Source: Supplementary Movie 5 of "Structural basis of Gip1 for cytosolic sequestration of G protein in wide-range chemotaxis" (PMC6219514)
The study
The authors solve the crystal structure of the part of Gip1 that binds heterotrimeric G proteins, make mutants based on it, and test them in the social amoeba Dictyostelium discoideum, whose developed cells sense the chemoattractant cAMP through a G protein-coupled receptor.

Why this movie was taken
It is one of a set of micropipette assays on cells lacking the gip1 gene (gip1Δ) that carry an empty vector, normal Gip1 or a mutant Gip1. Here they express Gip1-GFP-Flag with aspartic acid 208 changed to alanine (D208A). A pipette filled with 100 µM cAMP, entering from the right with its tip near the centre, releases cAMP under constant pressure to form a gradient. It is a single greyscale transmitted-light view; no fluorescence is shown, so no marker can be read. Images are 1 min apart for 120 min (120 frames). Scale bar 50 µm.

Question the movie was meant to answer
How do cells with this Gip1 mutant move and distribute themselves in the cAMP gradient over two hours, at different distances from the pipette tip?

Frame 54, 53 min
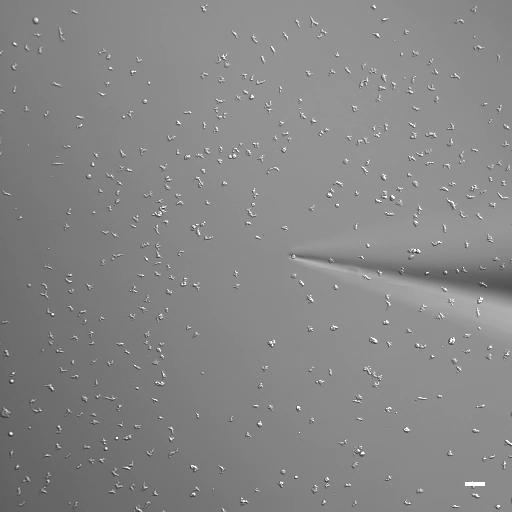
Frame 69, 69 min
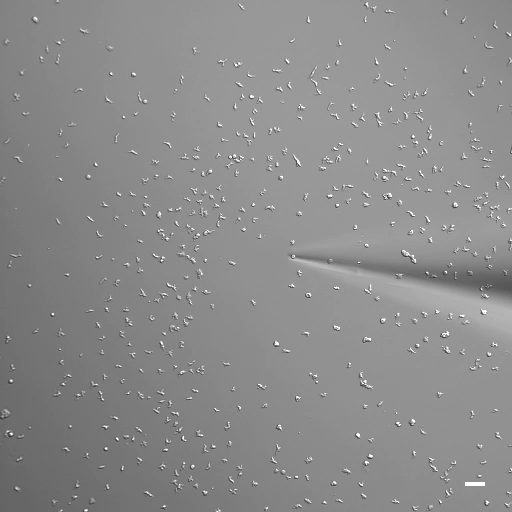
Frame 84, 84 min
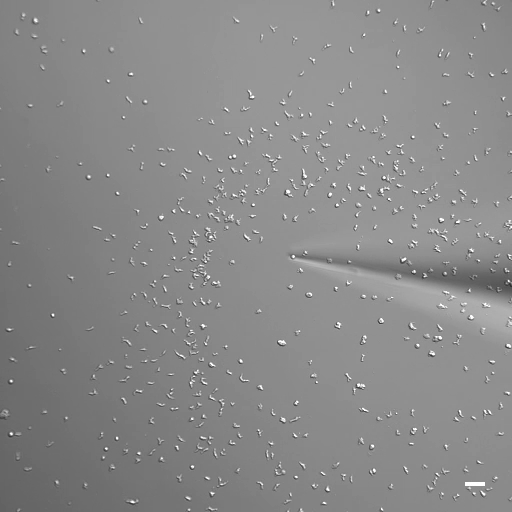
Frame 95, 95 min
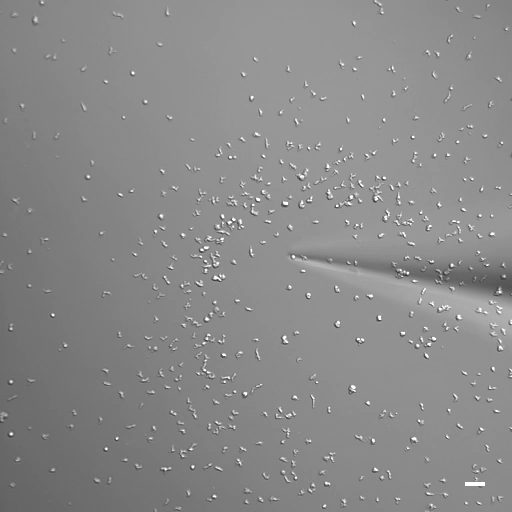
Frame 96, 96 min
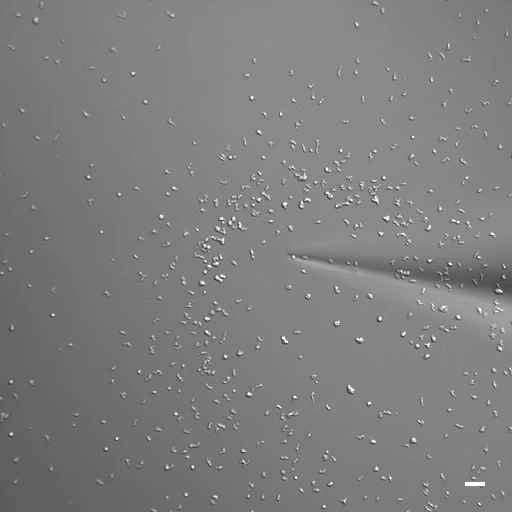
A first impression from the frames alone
The front is a nearly straight wall of cells, not an arc at constant distance from the cAMP source. Seen: from about 44 to 57 min, and clearly at 75-89 min, the leading edge opposite the shaft is a sharp, nearly straight column. At tip height it is about 200 µm from the tip at 75-84 min. Its lower limb, equally sharp, is roughly twice that distance or more, with sparse substrate ahead. It becomes rounder only late (109-120 min), as the lower limb breaks up and spreads. Established: a pipette without flow should give roughly concentric contours. Inference: a single saturating cAMP concentration cannot set the whole edge. The lower limb may be a travelling band whose leaders are slow for another reason, such as cells degrading or relaying cAMP and reshaping their own gradient. A cAMP field skewed by slow flow or the pipette body, or simply the arrival history of cells from that side, could do the same. The background's near/far comparison assumes distance stands for concentration, so this matters for reading the assay.

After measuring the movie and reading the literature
Cell front follows a skewed chemical field
In one movie the crowd of amoebae forms a lopsided front rather than a ring around the pipette, and 175 of 210 tracked cells on its lower part steer to the same side of the tip, which suggests a bent attractant gradient, although its cause (such as slow fluid drift) is untested because no dye image is available.

What could not be tested comes first. No image of the pipette dye is available, no fluid motion is visible, and cAMP breakdown was not blocked. The cause below is inference. There is one movie per cell line.

The observation itself holds. Between about 64 and 94 min the D208A cells gather on the left into a column whose shape ignores distance from the pipette: in frames 74-84 the densest line is 205-237 µm from the tip near its height but 552 µm away at the bottom, and the distance varies strongly in 8 of 8 time windows. It is a shallow arc more than a straight wall, and the lowest part is faint. Earlier, only its upper and middle part is clear.

If the field were centred on the tip and cells had merely arrived unevenly, they should still point at the tip. They do not: 175 of 210 tracks on the lower limb head to the same side, by a median 27°. Cells on the other side of the pipette, analysed alone, converge on nearly the same place down and right of the tip. About that place the left ridge is much rounder in the three windows examined, and the whole ring is rounder in 5 of 6 windows and tied in one. A point source with slow drift, fitted to half of the field, predicts headings in the other half better than the tip does in 11 of 12 tests.

The skew is not peculiar to D208A. The same test succeeds in 12 of 12 cases for ΔC-tail and 10 of 12 for WT, but vector is weak (8 of 12, four clearly). Directions differ: left in WT, left and down in ΔC-tail. The rounder-front result does not generalise: ΔC-tail 6 of 6, vector 4 of 6, WT 3 of 6. The near-vertical wall is seen in D208A only.

Slow bath drift is the simplest cause, because the direction stays steady in WT and ΔC-tail while cells redistribute. In D208A the early direction is unstable, and the fitted field does not make the ridge one concentration, failing at 90-110 min. Cell-made gradients remain possible; a band of that kind is known (PMC4794234).

The paper measures direction against the tip and bins by distance over all angles (Fig. 7). Front shape is not discussed in the passages read. The damage is limited: re-scoring against the skewed field changes the near-tip index by at most 0.03 and leaves WT above the mutants. This looks like an ordinary assay distortion, checkable in the authors' dye channel, rather than new cell biology.

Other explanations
1. Cells bend or steepen the gradient by degrading or relaying cAMP (about 20% as main cause; not tested, needs a phosphodiesterase block or Sp-cAMPS). For: known in Dictyostelium (PMC4794234); dense band. Against: skew direction is steady in WT (-174 to -179°) and ΔC (-149 to -158°) from 20 to 120 min while cells redistribute; initial seeding offset (20-61 µm) does not predict it in WT. Lower-limb leaders are not slow at 60-80 min (5.3-5.8 against 4.8-4.9 µm/min at tip level), but at 40-60 min the lowest box is the slowest (4.5 against 5.0).
2. Arrival history alone (about 5%). For: a sparse patch left and below the tip at 0-10 min. Against: it does not turn 175 of 210 tracks to one side. It may sharpen the band.
3. Pipette body or shaft leak (about 10%, not tested). For: D208A and vector skew toward the shaft side. Against: WT and ΔC skew away from it.
4. Stage drift, tracking or cell-placement bias: rejected for D208A. WT pipette shifts up to about 20 px early and some registrations are unreliable.
5. A D208A-specific cause of skew: not supported, since WT and ΔC are more strongly skewed; one movie per line, so genotype and dish cannot be separated.

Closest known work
Nearest opened: PMC4794234 (passages): Dictyostelium degrading attractant forms a dense leading band; agarose restricts convection; degradation reshapes imposed gradients. Same: dense band, warning that assumed gradients may be wrong. Differs: no point-source pipette or front shape. What is left as new is only the measured off-tip convergence and non-concentric front in these movies. PMC8369479 (passages): gip1Δ loses chemotaxis at high cAMP; no front geometry. PMC8362602 (passages): cAMP visualised with Alexa dye; no skew in passages read. PMC7158383 (passages): device review; designs that reduce convection to stabilise gradients. PMC7617951 (title and opening only): advection shapes chemokine gradients. The early Gip1 paper (Kamimura 2016) was not found in the open library.

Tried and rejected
Per-frame edges by angle and row: too noisy. Circle about the tip: rejected in D208A (8 of 8 windows). Front rounder about the convergence point in every movie: NOT general; vector worse in 2 of 6 windows, WT worse in 2 and tied in 1, where WT cells reach the tip so a ring is poorly defined. Does skew explain away the mutants' near-tip defect? No: scoring against a skewed field fitted only on cells >300 µm away changes the 20-150 µm index by at most 0.03 (5-min steps: D208A 0.40 to 0.40, ΔC 0.56 to 0.59, WT 0.77 to 0.79, vector 0.53 to 0.52); gains are larger at 450-600 µm (WT 0.58 to 0.70, D208A 0.55 to 0.63, vector 0.58 to 0.61). My indices come from all linked 5-min steps above a movement threshold and are not the paper's values. Direct flow measurement: not possible at 1-min frames without a tracer.

